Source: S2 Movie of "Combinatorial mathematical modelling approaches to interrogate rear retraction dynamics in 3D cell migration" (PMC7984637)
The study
The authors model, with Boolean logic, differential equations and stochastic simulations, the signalling that retracts the rear of a cell migrating in 3D matrix, and test some model predictions in A2780 human ovarian cancer cells.

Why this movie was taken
In the model, the kinase CDK1 can activate Ect-2 (an activator of RhoA) and the kinase Src can activate caveolae; inhibitors were used to compare the two inputs. Cells were seeded sparsely in 3D cell-derived matrix, and drug or vehicle was added 30 min before imaging. Transmitted-light widefield imaging, 20x objective, no fluorescent marker. Six labelled panels: top row, DMSO (vehicle), CDK1 inhibitor (RO3306) low, 1 µM, and high, 10 µM; bottom row, Src inhibitor (saracatinib) low, 0.3 µM, and high, 3 µM, and both inhibitors at the low doses. One frame every 10 min; the printed clock runs from 0 to 410 min. No scale bar.

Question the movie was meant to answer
Does inhibiting CDK1, Src or both change how the cells move and their shape, and does this depend on dose?

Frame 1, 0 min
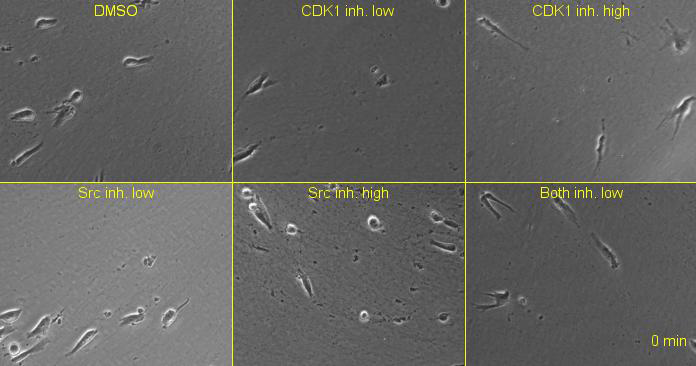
These A2780 ovarian cancer cells crawl through a fibrous matrix laid down by other cells. Each must push its front forward, grip the fibres through integrins, then pull its rear free. In the study's scheme, rear retraction depends on RhoA-driven actomyosin contraction: CDK1 can feed in through Ect-2, which loads RhoA with GTP, and Src through caveolae, membrane pits known from other work to respond to membrane tension at the rear. If either input is limiting, blocking it should leave cells with stretched tails and slower movement; if they back each other up, low doses together may do more than either alone.

The drugs have already acted for 30 minutes, so this is not an untreated baseline. Most vehicle cells are compact and elongated, with short ends. Under high CDK1 inhibitor and the low-dose combination, several cells carry long, thin or forked processes, which would fit rears that fail to let go, although a still frame cannot tell a tail from a protrusion. High Src inhibitor leaves spindle cells beside several rounded, phase-bright ones, perhaps poorly attached, dividing or dying. With so few cells per panel, these differences could be chance; movement will have to test them.

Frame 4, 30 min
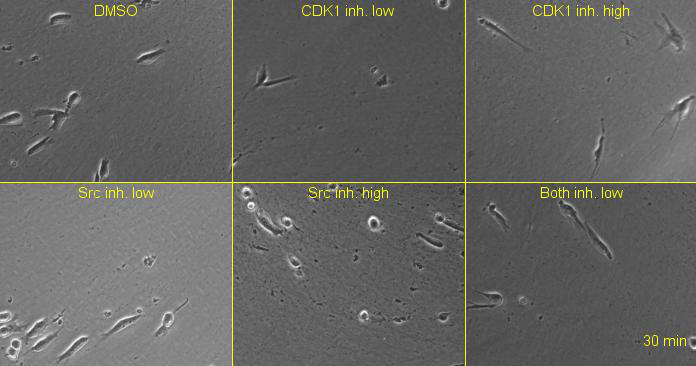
Vehicle cells are completing the full cycle of advance and release: several shift by roughly a third of a body length in 30 minutes while staying compact, so their rears keep pace with their fronts. Cells under high CDK1 inhibitor mostly stay put with their long processes, as expected if contraction or detachment is weakened, though failed protrusion would look similar.

Under low Src inhibitor, one cell pushes its front forward while the tip of its thin tail stays anchored, the clearest uncoupling of front from rear so far. A rounded cell nearby becomes two touching round bodies, probably dividing. High Src inhibitor does not stop movement: some spindles travel, while another shortens and rounds up, so its rear can probably still contract.

In the low-dose combination, one forked cell loses a prong and another advances prongs-first behind a smooth, retracted rear. I earlier took such forks as possible stuck tails; these look more like competing fronts.

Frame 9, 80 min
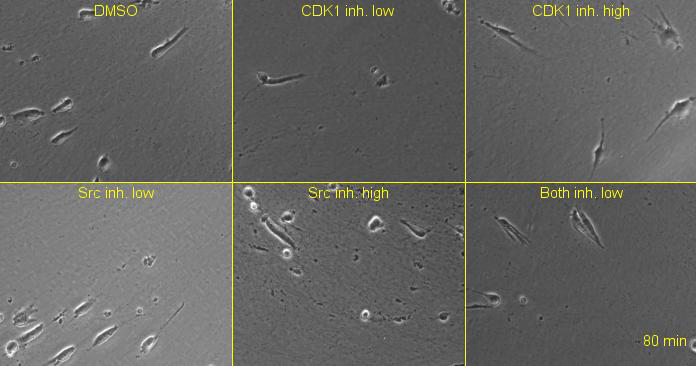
Dose alone is not deciding whether a rear lets go. Under low Src inhibitor, the cell with the anchored tail advances about a body length while its tail tip hardly moves, drawing the tail into a longer thread. Its neighbour also trails a thin thread but has lost most of it by 80 min and is compact again. The first rear probably has adhesions too strong for its contraction to break; the neighbour shows the machinery still works.

Under high CDK1 inhibitor, cells still hold their ground, yet one loses one of its two long processes. Under the low dose, a process extends, then withdraws within 10 minutes. Retraction is thus not abolished, so reduced travel could equally reflect poor polarity or protrusion.

In the low-dose combination, two cells lying end to end slide side by side. The fork that lost a prong splits its front again and still advances by nearly half a body length, so competing prongs do not by themselves stop travel. The prongs-first cell, by contrast, has almost stopped. One vehicle cell stretches markedly as it travels, so elongation alone does not mark a drug effect.

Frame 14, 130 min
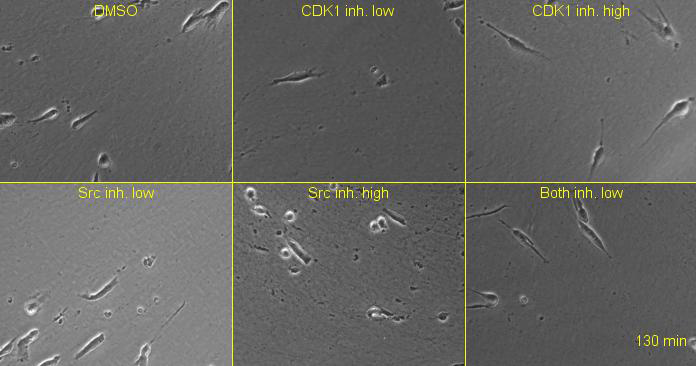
High Src inhibitor is not stopping rear release. One long spindle pushes forward while its rear thins into a thread; the thread then goes within about 10 minutes and the cell shortens, leaving a small remnant behind. Contraction probably built up until the last adhesions or the membrane itself gave way. Another spindle advances thin-end first and pulls its blunt rear in behind. A rounded cell there becomes two touching bodies, so it was probably dividing; both are still round 40 minutes later.

Under low Src inhibitor, the anchored tail tip still holds as its cell creeps on. High CDK1 inhibitor cells again travel little, one lengthening a process without moving its body. Under the low dose the migrating cell advances with its rear following, and a rounded cell at the field's edge resolves into two that spread and part by 120 min, apparently a division. Vehicle cells move freely and pass in opposite directions.

With both drugs, the paired cells slide past one another and a forked cell becomes a single spindle with a trailing thread. The prongs-first cell remains stalled, so its early advance was not sustained.

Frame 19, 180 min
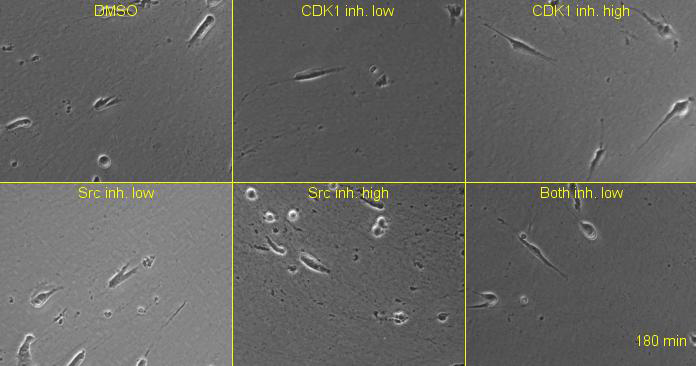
Rounding is reversible here, even under high Src inhibitor. The round cell beside the travelling spindle pushes out a process at about 160 min and is elongated by 180, so it was alive and can regain adhesion and polarity, perhaps after division. Others go the opposite way: a small cell that had elongated by 130 min is round again by 180, and another, spread along the matrix at 130 min, balls up by 170 and leaves a remnant. The spindle that shed its thread stays elongated and keeps moving, so losing the tail did not cost it its grip. The two touching bodies remain round, so their respreading, if they are daughters, is slow.

Vehicle cells still travel in opposite directions, but one grows several prongs at its front, so competing fronts are not drug-specific. Under low Src inhibitor, the anchored tail tip still holds as its body leaves the field. The low CDK1 inhibitor cell now advances ahead of a long, fine thread, so the bulk of its rear moves while a remnant lags. High-dose cells barely travel.

With both drugs, one of the paired cells withdraws its long tip within about 20 minutes while the single spindle extends forward. Contraction is thus not abolished, but this cell also becomes oval and phase-bright, so it may be rounding for mitosis rather than retracting to migrate.

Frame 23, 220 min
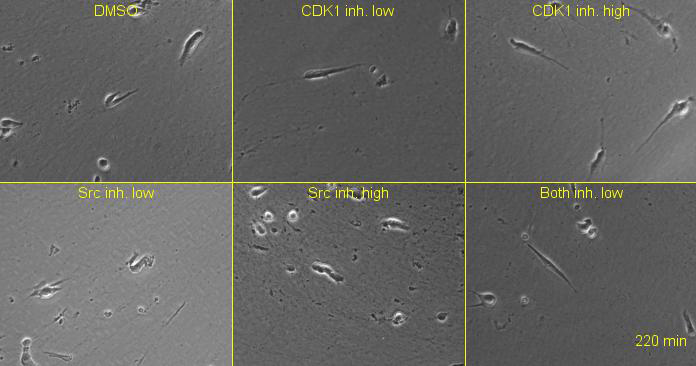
Mitosis, not migration, now best explains the tip withdrawal seen with both drugs at low dose. The same oval, phase-bright cell becomes two touching bodies by 200 min, probably dividing. CDK1 drives mitotic entry, so this dose apparently leaves enough activity for it, and that withdrawal is weak evidence for migratory contraction.

Cells under high CDK1 inhibitor can still release a rear quickly. One drops most of its long rear process between 180 and 190 min, shortens, then extends its opposite end over the next 30 minutes. Adhesion probably yielded to residual contraction, so this cell does not lack rear retraction, though its neighbours still barely travel.

High Src inhibitor still permits spreading. The two bodies I called slow to respread send out a process at 190 min and appear as one elongated outline by 220, perhaps overlapping daughters. Another round cell tapers, while the recently elongated one rounds again, so attachment there looks unstable.

Under low Src inhibitor, the anchored tip stays put, but its link to the departed body is no longer clear; the tail may have torn. A vehicle cell shortens, then re-extends its front.

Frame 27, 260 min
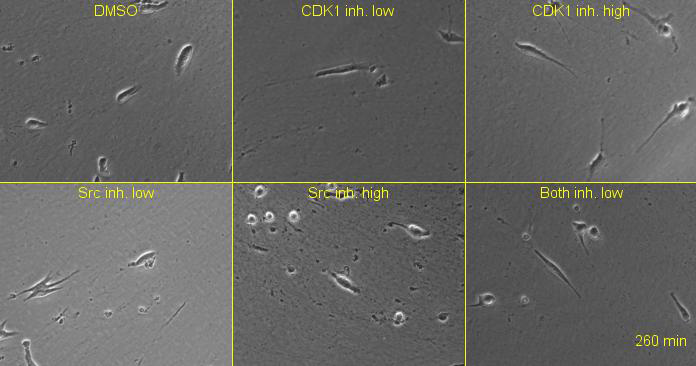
Cells under high Src inhibitor can still polarise, but their rears behave differently from one cell to the next. The two bodies that had taken on one elongated outline now move as a single spindle: the body goes forward while its rear tip stays in place, drawing the tail into a thread from 240 min. It probably generates traction at its front before its rear adhesions yield. No second daughter is left behind, so overlapping daughters look less likely than an incomplete division whose halves merged. The spindle that had shed its thread thins its rear again, then draws most of it in by 260 min. Nearby, one elongated and one tapered cell round up, so attachment remains unstable.

Among vehicle cells, one leaves its neighbour and travels compactly, another draws in its prongs as it advances, and a cell that had been a sphere lengthens at 260 min, perhaps beginning to divide.

With both drugs, one touching body spreads and extends long processes, while its partner stays round. This fits daughters readhering at different rates, so low-dose inhibition does not block spreading. The stalled prongs-first cell is drawing in its processes and brightening.

High CDK1 inhibitor cells keep their processes and barely advance. Under low Src inhibitor, a cluster extends several prongs, perhaps competing fronts or overlapping cells.

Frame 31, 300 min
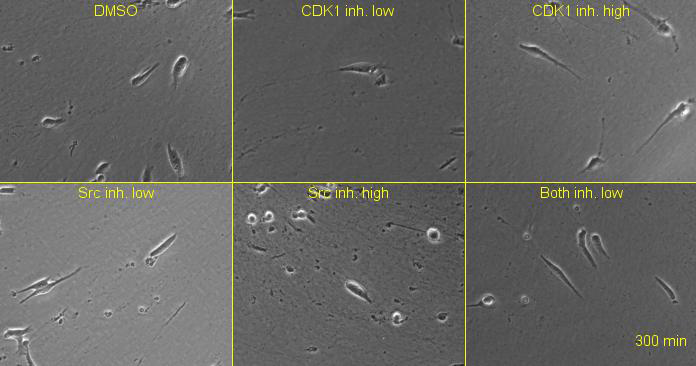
Under high Src inhibitor, the cell with the anchored tail rounds up without giving up ground. Its front tip does not pull back; instead it blunts while the rear of the body is drawn forward, and by 290 min the cell is a bright sphere on a thin, taut thread. Contraction therefore persists while the rear tip holds. The sphere is about as wide as the cell was before it split in two, which supports the idea that the two halves merged. Weakened adhesion could explain the rounding; mitotic rounding, which can leave such tethers, would look similar. The neighbouring spindle keeps advancing thin-end first with a smooth, rounded rear, and one round cell extends processes.

With both drugs, the partner that lagged now spreads too. By 300 min the pair are two elongated cells side by side, which strengthens the reading of a completed division. A third cell there moves about half its length, rear following, while the stalled prongs-first cell becomes a bright round body on a stalk.

The vehicle cell that lengthened becomes two bodies by 270 min, and one is respreading by 300, so division and readhesion also occur without drug. Other vehicle cells keep travelling, one with a forked front.

The low CDK1 inhibitor cell draws its rear in while its front hardly moves where it meets fixed material, so here an obstacle or poor protrusion limits travel. High-dose cells stay nearly in place. Under low Src inhibitor, a compact cell extends into a spindle, and the cluster loses a prong.

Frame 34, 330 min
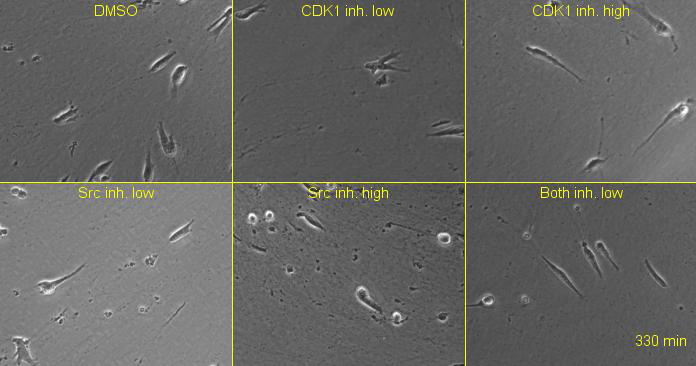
Under high Src inhibitor, cells can still rebuild a polarised shape quickly: the rounded cell that had begun extending processes is a spindle by 310 min and stays one. The neighbouring spindle creeps on thin-end first, its rear swelling into a phase-bright bulb, perhaps as contraction there squeezes contents forward. The tethered sphere has not respread; by 330 min it has shifted nearly its own width away from its anchored tip and become oval. The thread stays in place behind it and its contact with the cell is no longer clear, so the tether is probably stretching or giving way at the body end while the tip still grips the matrix. The oval shape could be early division or weak attachment.

Low CDK1 inhibitor now shows the reverse of its last limit: the cell draws in its rear to a fine thread while its front splits into several prongs, so probably competing protrusions, not contraction, limit travel. High-dose cells barely move.

Under low Src inhibitor, one cell leaves its attached debris behind and the forked cluster withdraws its prongs into one body between 320 and 330 min. With both drugs, the outlying spindle advances with its rear released, and the presumed daughters move together. Vehicle cells keep travelling.

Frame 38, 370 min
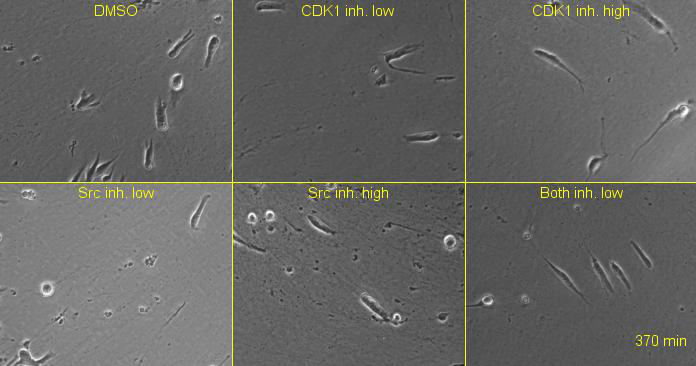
Under low Src inhibitor, cells can still contract strongly. One with a long process draws it in between 330 and 350 min and is a bright sphere by 370, so its adhesions yielded; mitotic rounding is as likely as failed attachment. Another splits its front into two prongs that open into a V by 350 min, then withdraws one and becomes a single spindle on a new heading. Competing fronts here resolve into a turn, probably as one prong's adhesions lose out.

The low CDK1 inhibitor cell likewise cuts its prongs to two and clears its rear remnant, while a compact cell enters and travels steadily. High-dose cells keep their processes and barely move, though one slims into a smoother spindle, still held by a beaded tail with an anchored tip.

Under high Src inhibitor, the bulbous rear flattens as that cell elongates. The sphere, now clearly apart from the visible thread, is round again and undivided, which weakens my early-division reading; the thread and its tip remain on the matrix.

With both drugs, the outlying spindle advances most of a body length opposite to the presumed daughters, whose rears also follow. A vehicle cell again fans its front into prongs.

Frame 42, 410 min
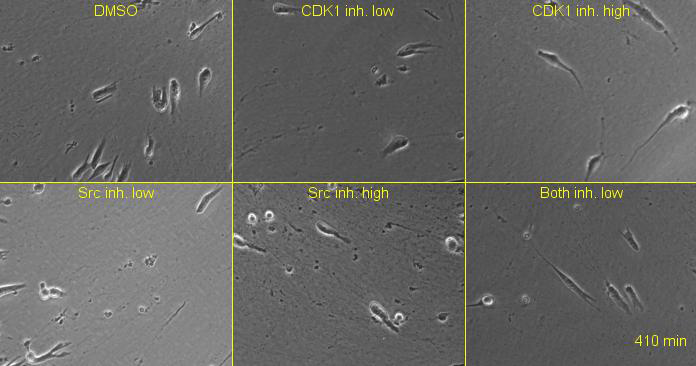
Mitosis explains at least one bright sphere under low Src inhibitor: it becomes two touching bodies by 380 min, and these begin to elongate and respread by 410. That favours mitotic rounding over the failed attachment I had weighed equally.

Under low CDK1 inhibitor, the V-shaped cell resolves its competing fronts by rupture as much as retraction: the link to one thin prong breaks between 380 and 390 min, leaving a short fragment on the matrix, and the cell moves on. The travelling cell there shortens because its rear advances faster than its front, so contraction is working. One high-dose cell draws its smooth rear forward along its process, its beaded tail still anchored; the others barely move.

Vehicle cells advance prongs-first with smooth rears, and a rounded one respreads. With both drugs, the outlying spindle shortens and the presumed daughters keep travelling, but another cell stretches at both ends, its front and rear probably pulling against each other. Under high Src inhibitor, spindles creep thin-end first and the sphere that left its thread stays undivided.

Overall, no treatment abolishes rear release. Poor travel at high CDK1 inhibitor is the clearest apparent dose effect: cells there usually shift less than a tenth of a body length in 30 minutes, against about a fifth to three fifths for travelling vehicle cells. With only four such cells, this needs larger samples.

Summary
A2780 cells move by protruding along matrix fibres, gripping them, then contracting to free the rear. In the study's scheme CDK1 feeds this contraction through Ect-2 and RhoA, and Src through caveolae. Vehicle cells completed the cycle repeatedly. Low CDK1 inhibitor left release intact: one cell trailed a thread (130–220 min), split its front (330 min), then broke off one prong and moved on (by 390 min). High-dose cells kept long processes and advanced little, although one dropped its rear between 180 and 190 min and another drew its rear forward, tail tip still anchored, at 370–410 min. Under low Src inhibitor, one tail stayed anchored while its cell left, yet others retracted prongs and turned. High Src inhibitor left rounded cells beside creeping spindles; one shed its trailing thread by 130 min, while another rounded up at 290 min on a thread it later left behind. With both drugs, a probable division (200 min) gave two cells that spread and travelled. Contraction thus survived every treatment, but its coordination with adhesion and protrusion varied.

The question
Partly. High CDK1 inhibitor gives the clearest apparent dose effect. Its four trackable cells were elongated and typically moved less than a tenth of a body length per 30 min, against about a fifth to three fifths for travelling vehicle cells and a sixth to a half for low-dose cells. In other work, depleting cyclin B1, a CDK1 partner, made A2780 cells longer and slower, with poor rear retraction (PMC12301658), which fits. For Src, the high dose has more rounded cells and slow spindles, but some rounding was present at 0 min and low-dose cells are also variable, so a dose effect is uncertain. The combination shows no obvious synergy: some cells travel compactly, while one stretches by 410 min and another stalls after 30 min and rounds up on a stalk from about 230 min. Few cells, some cut off by the field edge, and no pre-drug baseline make these values rough. Slow travel alone cannot separate failed retraction from failed protrusion.

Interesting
1. Cells leave long-lived material. A beaded trail under low CDK1 inhibitor is present from the start to 410 min, a tail-like remnant under low Src inhibitor lasts from 220 to 410 min, and a prong fragment appears at 390 min. These could be retraction fibres, migrasomes or torn cytoplasm, so release may sometimes occur by membrane rupture. Persistence is clear, identity is not. Membrane, integrin and tetraspanin-4 labels would test it.

2. High CDK1 inhibitor may hold some rears without abolishing contraction. One cell's process keeps its tip in place from 0 to 410 min as its body shifts about half a body length away. Stronger adhesion is not the expected cause, because CDK1 inhibition shrinks adhesion area in HeLa cells (PMC6122981); weakened RhoA-driven contraction or lost polarity fits better. My confidence is moderate for the anchoring and low for the cause. Paxillin imaging with a RhoA sensor, plus CDK1 depletion, would help.

3. Apparent divisions occurred in vehicle, low CDK1 inhibitor (at the field's edge), the low-dose combination and both Src panels, but I saw none under high CDK1 inhibitor. This fits blocked mitotic entry, weakly given so few cells. Under high Src inhibitor one pair of bodies (90 min) became a single spindle and then a sphere as wide as the original cell, so that division may have failed. A cell-cycle reporter and a nuclear label could separate these effects from direct effects on migration.

